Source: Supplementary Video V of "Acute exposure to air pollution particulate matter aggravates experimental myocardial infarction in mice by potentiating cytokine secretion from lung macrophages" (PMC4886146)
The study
The authors give mice a surrogate for air pollution particles, Residual Oil Fly Ash (ROFA, 1 mg/kg in saline), through the nose, and test how it affects inflammation and experimental myocardial infarction, and what part alveolar macrophages play.

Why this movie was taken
It is one of three movies (IV to VI) from an experiment combining alveolar macrophage depletion (clodronate liposomes given through the nose; PBS liposomes as control) with later ROFA exposure. Which group this file shows is not labelled; from file order it may be ROFA with control liposomes, but this is unsure. Mice are C57BL/6J. Leukocytes are labelled with rhodamine injected behind the eye, and a mesenteric vein of an exposed loop of ileum is filmed in the anaesthetised mouse by intravital microscopy. Single grey-scale panel. In the paper's intravital protocol, filming is 3 h after exposure. The paper counts leukocytes slower than erythrocytes as rolling, and those stationary for at least 30 s as adherent. Frame interval and scale are not given.

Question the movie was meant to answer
How do labelled leukocytes move in the vein in this treatment group, and do any roll or stay attached?

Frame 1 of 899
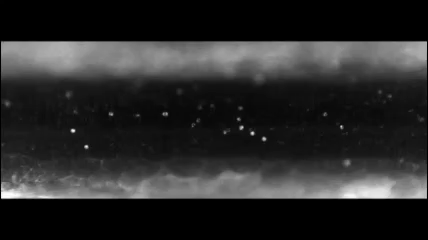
This is a mesenteric vein in a living mouse, where blood drains from the ileum past an endothelium that can catch passing leukocytes. In venules and veins generally, inflamed endothelium displays P-selectin, which binds leukocyte PSGL-1 in brief, force-bearing bonds, so cells roll. Chemokine signals then activate leukocyte integrins, which grip ICAM-1 and stop the cell. The experiment asks whether inhaled particles can trigger this far from the lung, and whether alveolar macrophages, probably through cytokines released into the blood, carry the message. The treatment group here is uncertain.

The unlabelled erythrocytes and plasma leave the lumen dark between brighter perivascular tissues, while rhodamine marks individual leukocytes. Roughly one to two dozen round cells are scattered along the vein, a few of them close together but with no large aggregates. Many look compact rather than streaked, which suggests that they are moving slowly or are held, since cells in fast flow would tend to blur. Those seen over mid-lumen may be touching the wall nearest the objective, and the softer ones probably lie deeper. The faintest specks could be platelets, which rhodamine dyes can also label. One frame cannot separate rolling from adhesion; that needs tracking over time, with adhesion requiring 30 s without movement.

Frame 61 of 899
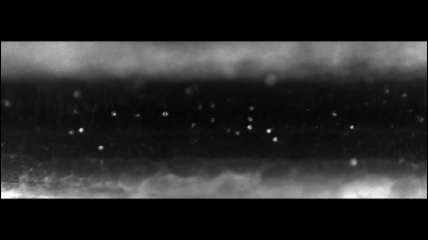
Most of the sharply focused leukocytes are rolling along the vein wall, which supports the earlier reading that the compact cells were slow. They all travel the same way, presumably downstream, typically covering about two or three cell diameters. Several others hold position while neighbours roll past, so tissue drift cannot explain the movement.

The wall also gains a leukocyte. Early in the interval a sharply focused cell appears near the upstream end, roughly ten diameters inside the view, where none was visible just before. It rolls about five diameters and nearly catches a slower cell ahead. It was probably caught from flow by selectin, or it made a slip too fast to be followed. Elsewhere, a roller barely advances beside a stationary cell, then pulls away faster. Uneven speeds fit selectin bonds, probably P-selectin–PSGL-1, forming at the front and breaking at the rear. Rollers over mid-lumen, where free cells would be swept away quickly, are probably on the wall facing the objective.

The stationary leukocytes may be held by activated integrins, but without a frame interval they cannot yet be called adherent by the 30 s rule. None visibly switches from rolling to arrest here.

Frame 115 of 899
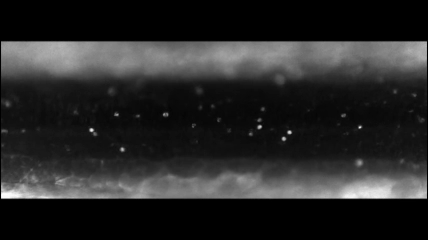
Leukocytes keep rolling downstream at clearly different individual speeds, and two overtakings show this best. Near the upstream end, a fainter cell draws level with a brighter one and passes it; in mid-vein, one of two bright neighbours does the same. Neighbouring cells should meet similar flow, so their differences probably reflect selectin bonding, local endothelial ligand or distance from the wall.

The largest advance belongs to a softer, fainter upstream leukocyte in a lane beside a fixed cell. It creeps at first, then makes two abrupt steps and gains about seven diameters in all, while rollers around it gain two to five. Failure and re-forming of a few bonds would explain such steps. Many rollers also appear to surge together, but the picture itself is held and refreshed at those moments, so this says nothing about blood flow.

At least five cells, several in mid-lumen, hold position throughout, making firm integrin-mediated attachment more likely, though 30 s still cannot be confirmed. Another advances only slightly, and no roller clearly arrests. Faint newcomers enter from upstream, so the wall continues to handle arriving leukocytes.

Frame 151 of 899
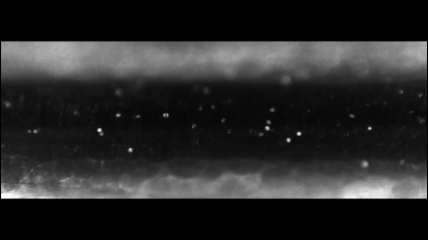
Leukocyte rolling continues along the vein, with most sharp rollers gaining about two cell diameters. Individual speeds still change. The brighter upstream leukocyte that had been overtaken now closes on its fainter partner, while in mid-vein a leading cell doubles its gap over a slower neighbour. Such a reversal between the same two cells fits fluctuating selectin bonds better than a fixed difference in cell size, ligand or distance from the wall.

Softer cells near the vein's margins also advance, so rolling probably involves other parts of the wall too. Near the upstream end, at least one faint cell seems to jump forward and then crawl, perhaps releasing and being recaptured, though its identity across the jump is uncertain.

At least five cells remain fixed, consistent with integrin-mediated adhesion, and another creeps less than one diameter, possibly slow rolling. No clear roller-to-arrest transition occurs.

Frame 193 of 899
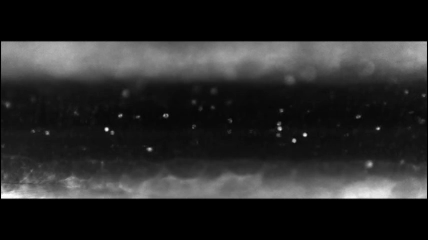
The endothelium keeps leukocytes rolling and appears to gain one from the flowing blood: a compact cell shows up in mid-vein with no visible predecessor upstream, then rolls more than two cell diameters. It is sharply focused almost at once, so it was probably tethered from flow by selectin, or slipped in from upstream too fast to be followed. A cell drifting slowly into focus is less likely.

Individual bonding matters among the other rollers too: near one margin, a leukocyte covers about three and a half diameters, while another creeps half of one. The longer step that several seem to share at the end follows a moment when the whole picture is held, so no flow pulse need be invoked.

In the mid-vein cluster, a bright roller closes on its neighbour, shifts sideways and draws level, while a fainter cell catches up from behind. Such contacts can alter rolling, but no lasting aggregation is evident.

At least five cells remain fixed, consistent with integrin-mediated adhesion. No roller clearly arrests.

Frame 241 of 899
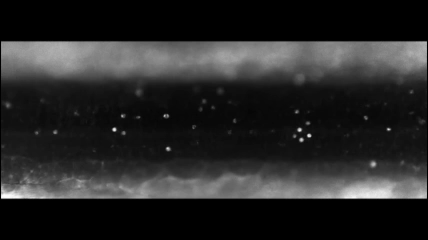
Rolling leukocytes now show abrupt, individually timed steps, the best evidence so far that changing adhesive bonds shape their movement. In the mid-vein cluster, three cells start almost abreast. The bright middle one suddenly advances about two diameters and then slows sharply. Its fainter neighbour jumps next, overtaking it, while the leading bright cell creeps forward only about one diameter. Late in the interval, a faint upstream leukocyte likewise pulls away from its brighter partner. Because these steps are staggered, a shared flow pulse or frame timing cannot explain them. More likely, a few selectin bonds break, flow carries the cell forward, and new bonds catch it. The smeared outlines during the jumps fit brief fast motion, though frame blending could exaggerate them.

Five rollers end close together because followers catch slower leaders, but their spacing keeps changing, so stable aggregation is unlikely. Meanwhile, a leukocyte near one margin rolls about four diameters fairly steadily. At least five cells remain fixed, and no roller clearly arrests.

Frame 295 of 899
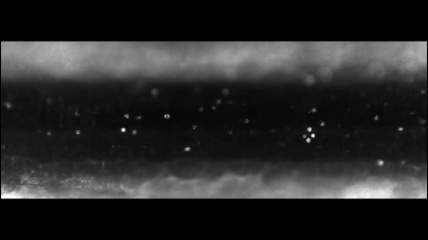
The leukocytes keep rolling, and the mid-vein group shows how one slow cell can bunch others on the vein wall. The bright leader creeps less than one diameter, while two cells behind it gain about two and a third gains one or more, packing four into a tight diamond. Two fainter neighbours roll on, about three diameters each, leaving the slow cells behind. The leader probably has stronger or more numerous selectin bonds, or early integrin engagement; it is slow rolling, not arrest. Dark gaps still separate the cells, so crowding explains the group better than aggregation.

Apparent shared changes in step length match moments when the whole picture is held and then refreshed, so they do not report flow. One upstream leukocyte makes its own abrupt step of more than a diameter, briefly appearing double because two successive pictures are blended, consistent with bond release and recapture.

Several cells stay fixed as a roller passes one of them. No clear new arrest occurs.

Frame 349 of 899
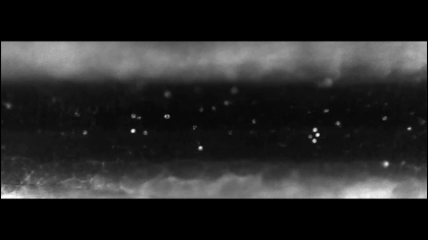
The four leukocytes bunched in mid-vein now roll as a unit: each advances about one diameter and the diamond keeps its shape, while two fainter neighbours alongside pull about three diameters downstream. The common pace makes simple crowding behind a slow leader less convincing than I suggested earlier; weak cell-cell tethering, perhaps L-selectin binding PSGL-1 on a neighbour, is possible, as are mutual flow shielding and a ligand-rich patch of endothelium. Dark gaps persist, so contact itself is unproven.

Upstream, one roller creeps for most of the interval, then steps forward late, gaining about one diameter in all, to end close behind a fixed cell. This near-pause and release suggests that bonds can hold a cell briefly without firm arrest. A blurred cell near one margin covers roughly four diameters of a sharp cell.

At least five leukocytes remain fixed as others roll on, consistent with integrin-mediated adhesion. None clearly makes the switch here.

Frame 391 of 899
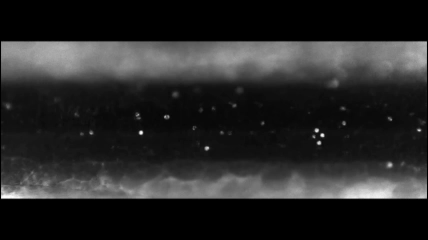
The most striking change is a probable release and recapture on the vein wall. A faint leukocyte that had been creeping ahead of a bright upstream roller vanishes near the end of the interval, and a similar cell appears about fourteen diameters downstream in the same lane, just behind a fixed leukocyte. If it is the same cell, its selectin bonds failed, flow carried it, and new bonds caught it. Alternatively, it was washed away and another cell tethered there.

The mid-vein diamond is opening: its upper leukocyte creeps less than half a diameter while the right and lower cells advance about one. This makes the cell-cell tethering I suggested less likely and favours individual bonding on the same patch of endothelium. A fainter neighbour rolls three to four diameters past them.

Upstream, the roller that had reached a fixed cell shifts sideways and draws alongside it, as if sliding around it. Several other leukocytes remain fixed, and none clearly arrests.

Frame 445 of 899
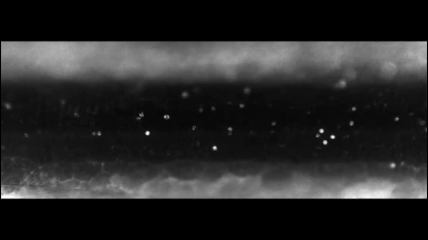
Fixed leukocytes do not block the wall for cells rolling behind them. The faint leukocyte caught last interval rolls up to the stationary cell ahead of it, then shifts sideways until the two lie abreast. Upstream, the roller already sliding around a fixed cell now edges past. Flow probably deflects each roller around the obstacle while selectin bonds keep it on the endothelium.

The mid-vein diamond keeps opening: its right-hand leukocyte gains about two diameters and the other three only about one. That further weakens my earlier suggestion of cell-cell tethering. Farther upstream, a follower halves the gap to the cell ahead, so close groups form and loosen as individual bonding varies.

Along one margin, large, out-of-focus bodies become clearer, and one advances about as fast as the soft leukocyte beside it. They are probably leukocytes rolling on the side wall, away from the focal plane. At least five cells remain fixed, and no roller clearly arrests.

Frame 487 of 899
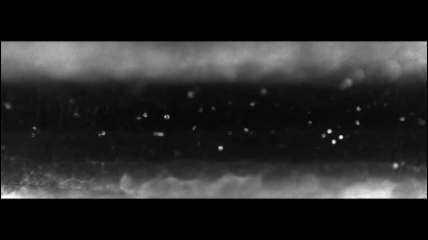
Two leukocytes lose their grip briefly and are held again or still near the wall. A faint mid-vein roller creeps at first, then speeds up through a chain of smeared images and is compact again at the end, seven to eight diameters downstream in the same lane. Because it is seen along the way, it is one cell slipping along the endothelium rather than one lost and another caught. The bright upstream leukocyte advances one to two diameters before stretching into a streak in the last frame. This is probably a sudden step caught by exposure or frame blending, because its slower neighbours stay compact; selectin bonds giving way would explain both.

The faint leukocyte that lay abreast of a fixed cell now pulls about three diameters past it, and the other sliding roller also clears its obstacle. Neither obstacle moves, which supports deflection around firmly held cells.

The mid-vein diamond largely stops opening: its members advance together by one to two diameters. Shared motion thus comes and goes, leaving cell-cell tethering unsettled. At the upstream end, a newcomer draws level with a slower roller. No roller clearly arrests.

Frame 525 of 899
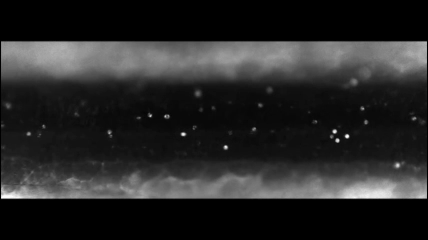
The bright upstream leukocyte keeps rolling after its sudden step, so its streak marked a fast slip while still near the wall, not detachment into the stream. It gains about five cell diameters in uneven strides, smearing again partway through and compact in between. A few short-lived selectin bonds, failing and re-forming, would explain this.

A newcomer at the upstream end shows a similar sequence: it creeps in, blurs faintly as it jumps about four diameters, then slows again behind two rollers. The intermediate blur makes release and recapture of one cell more convincing than earlier cases. In the next pair downstream, the fainter cell slips past its brighter partner.

The mid-vein diamond deforms as its trailing faint member advances most and its lower member least, again favouring individual bonding over cell-cell tethering.

A broad, blurred body along the opposite margin also drifts downstream, probably a leukocyte rolling there out of focus. At least five cells stay fixed, consistent with integrin-mediated adhesion, and no roller clearly arrests.

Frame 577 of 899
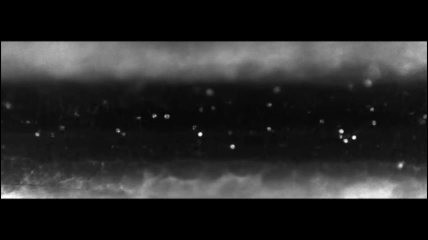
Rolling continues without a clear new arrest. The bright upstream leukocyte that slipped earlier gains more than three diameters, soon looking compact again, and passes beside a fixed cell without slowing to a stop or dislodging it. Its lane barely bends, so sideways deflection is needed only when a roller meets a fixed cell nearly head-on.

In the mid-vein diamond, the faint trailing leukocyte advances about two diameters and settles nearly level with the upper cell, in the gap above the lower one. Its neighbours gain less, which favours individual bonding over cell-cell tethering, although they may be crowding or shielding it.

Near the upstream end, several faint leukocytes make a long last step while a brighter neighbour moves only slightly. They probably have fewer selectin bonds, since neither pulses nor frame timing explains such unequal steps.

Along one margin, the smaller soft leukocyte now moves faster than the large blurred body beside it, so their earlier shared pace was not lasting. At least five cells remain fixed, consistent with integrin-mediated adhesion.

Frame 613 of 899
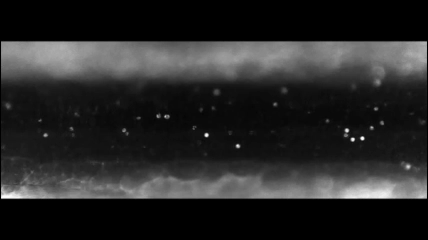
The clearest change is probably one leukocyte losing its hold and being caught again farther downstream. A mid-vein cell creeps about one diameter, then disappears from its lane. A faint signal followed by a compact cell soon appears in the same lane, past the bright diamond group and over twenty diameters downstream, where it rolls slowly. If this is one cell, its last selectin bonds failed and flow carried it until new bonds formed. Over such a distance, however, the loss of one cell and capture of another remains possible.

The diamond opens again as its right-hand leukocyte gains about two diameters and the others just over one, further weakening the case for cell-cell tethering. Along one margin, the brighter leukocyte draws ahead of a softer body it had overlapped, so two cells probably lie at different depths there.

Upstream, a roller closes on a fixed cell that does not move. Several cells remain fixed, and no roller clearly arrests.

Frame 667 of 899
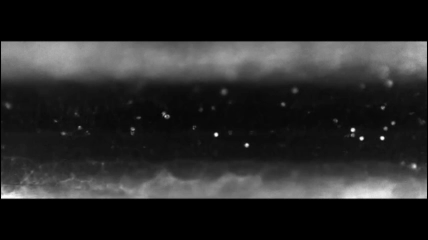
The leading leukocyte of the mid-vein group slips free of its slow neighbours and is caught again. It gains about one and a half cell diameters, smears late in the interval, then looks compact two to three diameters farther on in the same lane. The other three gain only one to two diameters, so a shared flow pulse cannot explain its jump. Probably a few selectin bonds failed and new ones formed before it left the wall. The original diamond has lost its front member without moving the rest, which argues strongly against stable cell-cell tethering.

Upstream, the roller closing on a fixed cell reaches it, then shifts sideways to lie partly alongside. The fixed cell does not move, again fitting deflection around a firmly held cell. In another upstream pair, the follower draws level with its leader, while fainter cells behind roll three to four diameters.

Several leukocytes remain fixed, and no roller clearly arrests.

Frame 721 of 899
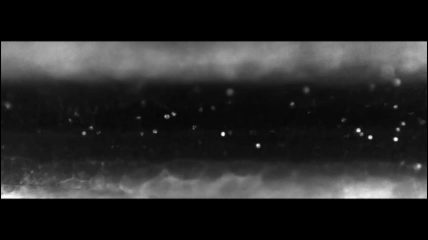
Rolling leukocytes keep sorting themselves by individual grip, and one clears a fixed cell without disturbing it. The upstream roller that had reached that cell slides around it, then moves about one diameter beyond. This completes the deflection begun last interval and again fits selectin rolling past a firmly held neighbour.

Just upstream, two leukocytes that began abreast separate. The brighter one makes an early jump of nearly two diameters, then slows, finishing well ahead of its fainter partner. Farther upstream, a trailing cell jumps about two diameters at the start and then rolls slowly behind its neighbours. Because these jumps come at different times, local bond failure and recapture explain them better than a flow pulse.

In the old diamond group, the faint leukocyte edges out from beside the slow upper cell, while the freed leader rolls on another three diameters without a new slip. Their loosening further favours individual bonding. At least five cells remain fixed, and no roller clearly arrests.

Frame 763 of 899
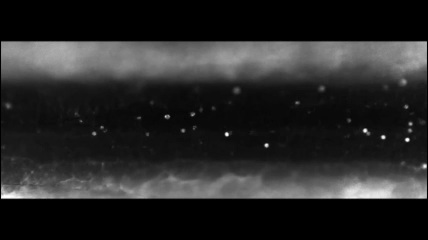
Individual loss of grip dominates this interval, as several rolling leukocytes slip ahead at different times and are held again. The bright member of the separating upstream pair gains about six diameters, smearing twice but compact at the end, while its faint partner gains only one. The leukocyte that cleared a fixed cell smears once, then rolls about four diameters on. Probably small sets of selectin bonds repeatedly fail and re-form along the wall.

The old diamond group, now near the downstream end, loses another member: its leading bright cell slips late and gains nearly three diameters, while the slow upper cell and its faint neighbour advance together by little over one. That remaining pair could still be tethered, but may simply share similar grip.

Another bright mid-vein leukocyte creeps less than a diameter, closing on a faint fixed cell ahead, so it is slow rolling, not arrest. Several fixed cells hold as rollers pass, and no roller clearly arrests.

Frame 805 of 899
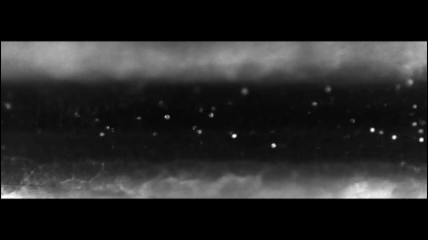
The last pair of the old diamond comes apart, which settles a question I left open: its members shared similar grip for a while and were not stably tethered. Near the downstream end, the faint leukocyte keeps beside the bright slow one at first, then pulls away late, gaining nearly three diameters to its partner's one and a half. Just ahead, cells that were almost in line across the vein also spread along it, from less than one diameter to about one and a half. The fastest smears twice before looking compact again, so it probably slipped as a few selectin bonds failed and re-formed.

In mid-vein, one roller smears as it reaches a fixed cell, passes beside it and ends about one diameter beyond; the fixed cell does not move. A bright slow roller also shifts sideways and passes the faint fixed cell it had been approaching, confirming slow rolling rather than arrest. At least five cells remain fixed, consistent with integrin-mediated adhesion, and no roller clearly arrests.

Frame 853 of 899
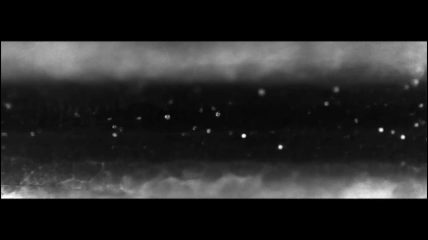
Rolling continues with the same stop-and-slip pattern, and a leukocyte rolls in at the upstream end. It creeps about one diameter at the edge of the view, jumps roughly four diameters almost at once, then creeps less than one more. The jump starts from a visible, slowly moving cell in the same lane, so brief bond failure and recapture explain it better than a fresh catch from the stream. Another, slightly streaked, enters behind it in the same lane.

One blurred leukocyte near a margin advances about two diameters, appears double late on, then settles another diameter or more downstream. Its neighbour along that margin makes no such jump, so brief bond failure explains this better than a flow pulse. In mid-vein, a faint leukocyte smears early and gains about six diameters, while a fixed cell upstream does not move. The bright slow roller now clears the faint fixed cell and leaves it in place.

Two leukocytes roll out of view downstream, so turnover keeps the number along the wall roughly steady. Several cells remain fixed, consistent with integrin-mediated adhesion, and no roller clearly arrests.

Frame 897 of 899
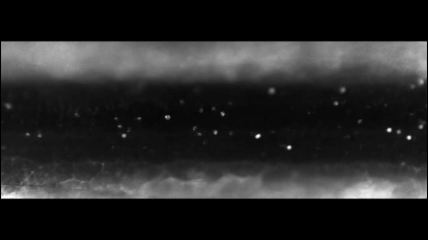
The vein ends the movie as it began, with leukocytes rolling over endothelium that holds a few of them still. The streaked newcomer near the upstream end creeps, jumps nearly two diameters midway, then slows, roughly halving the gap to the cell ahead, which makes no matching jump. This again fits selectin bonds failing and re-forming. In mid-vein, a faint leukocyte steps early and then passes a fixed cell that does not move.

One slow roller gains only about one diameter while its patchy rhodamine pattern changes from ring to lobes. It is probably turning over as it rolls, so fresh receptors meet the wall, though a small focus change could contribute.

One leukocyte leaves downstream, several others remain fixed and none clearly arrests. The movie therefore shows active rolling and probable integrin-mediated adhesion, but 30 s remains unconfirmed. Without a control or a labelled group, neither can be attributed to ROFA or to alveolar macrophages.

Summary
Leukocytes rolled along the vein wall while a few stayed fixed. In other venules, selectins on endothelium bind leukocyte PSGL-1 briefly, allowing rolling, and activated integrins gripping ICAM-1 hold cells still. Molecules were not imaged here, so those roles are inferred. Times are frame numbers because the interval is unknown.

From frame 1 to 897, rollers moved downstream at individual speeds, and at least five leukocytes kept their places. Mid-vein rollers bunched by 241, formed a diamond by 295, moved together around 349, then separated between 391 and 805. Similar grip on the wall explains this better than stable cell-cell binding. Abrupt slips (clear around 77–95, 467–525, 659–667 and 749) suggest that few bonds fail and re-form. Two cells appeared sharply inside the view, at 19 and 157, probably caught from flow or slipping in too fast to follow. Rollers slid around fixed cells without dislodging them (391–487, 667–721). Newcomers entered as others left. The strong shared stepping early on comes from pictures being held for about six frames, with a freeze about every 30, and is not evidence of flow pulses. No roller clearly arrested.

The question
Yes, leukocytes roll, and some stay attached. Many roll throughout, typically gaining about a fifth of a cell diameter per new picture, with uneven steps and overtaking. At least five remain in place to within about half a diameter, a slight drift they share, while rollers pass them. Some fixed spots are small and faint, so not all need be leukocytes. This is clear evidence of firm attachment for the length of the clip. If it plays in real time at a usual 30 frames per second it lasts 30 s, about the paper's criterion, but the rate is not given. Erythrocyte speed is not visible either, so formal rolling counts are not possible.

In the two companion movies of this experiment, the same detection finds two to six cells at a time in IV and none in VI, against 24 to 28 here, fixed cells included. Movie IV also has rollers and one fixed cell. This vein is therefore much richer in wall-bound leukocytes, but the groups are unlabelled and each is one vein, so ROFA or alveolar macrophage effects cannot be assigned. In rats, ROFA in the airways raised venular rolling and adhesion at 24 h (PMC1392236).

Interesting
1. Rolling did not convert to arrest in view. The fixed cells were already held at frame 1. Chemokine signalling or ICAM-1, rather than selectin capture, may limit adhesion; in flow chambers, neutrophils on P-selectin and ICAM-1 hardly stopped without chemokine (PMC8417109). Confidence is moderate, as the clip may be short. Surgery alone can induce P-selectin-dependent rolling (mouse cremaster, PMC4396399), so P-selectin blockade and unexposed controls are needed.

2. Rollers slipped one to several diameters at different times. Few bonds per cell could explain this; simulated P-selectin–PSGL-1 beads also stop and go (PMC2787012). In the two largest jumps, about fourteen and twenty diameters (391, 601–607), one cell vanished as another appeared in the same lane, so they were probably the same cell. I am fairly confident of the slips, less of the cause. High-speed imaging with graded P-selectin or PSGL-1 antibody should change pause lengths.

3. One bright roller covers about 17 diameters from 1 to 241 but only about 11 from 241 to 487. A bright neighbour does not slow, though some of the mid-vein group do. It may be switching to integrin-assisted slow rolling, or meeting more ligand. Confidence is low. Ly6G labelling, LFA-1 blockade and ligand mapping would separate these.

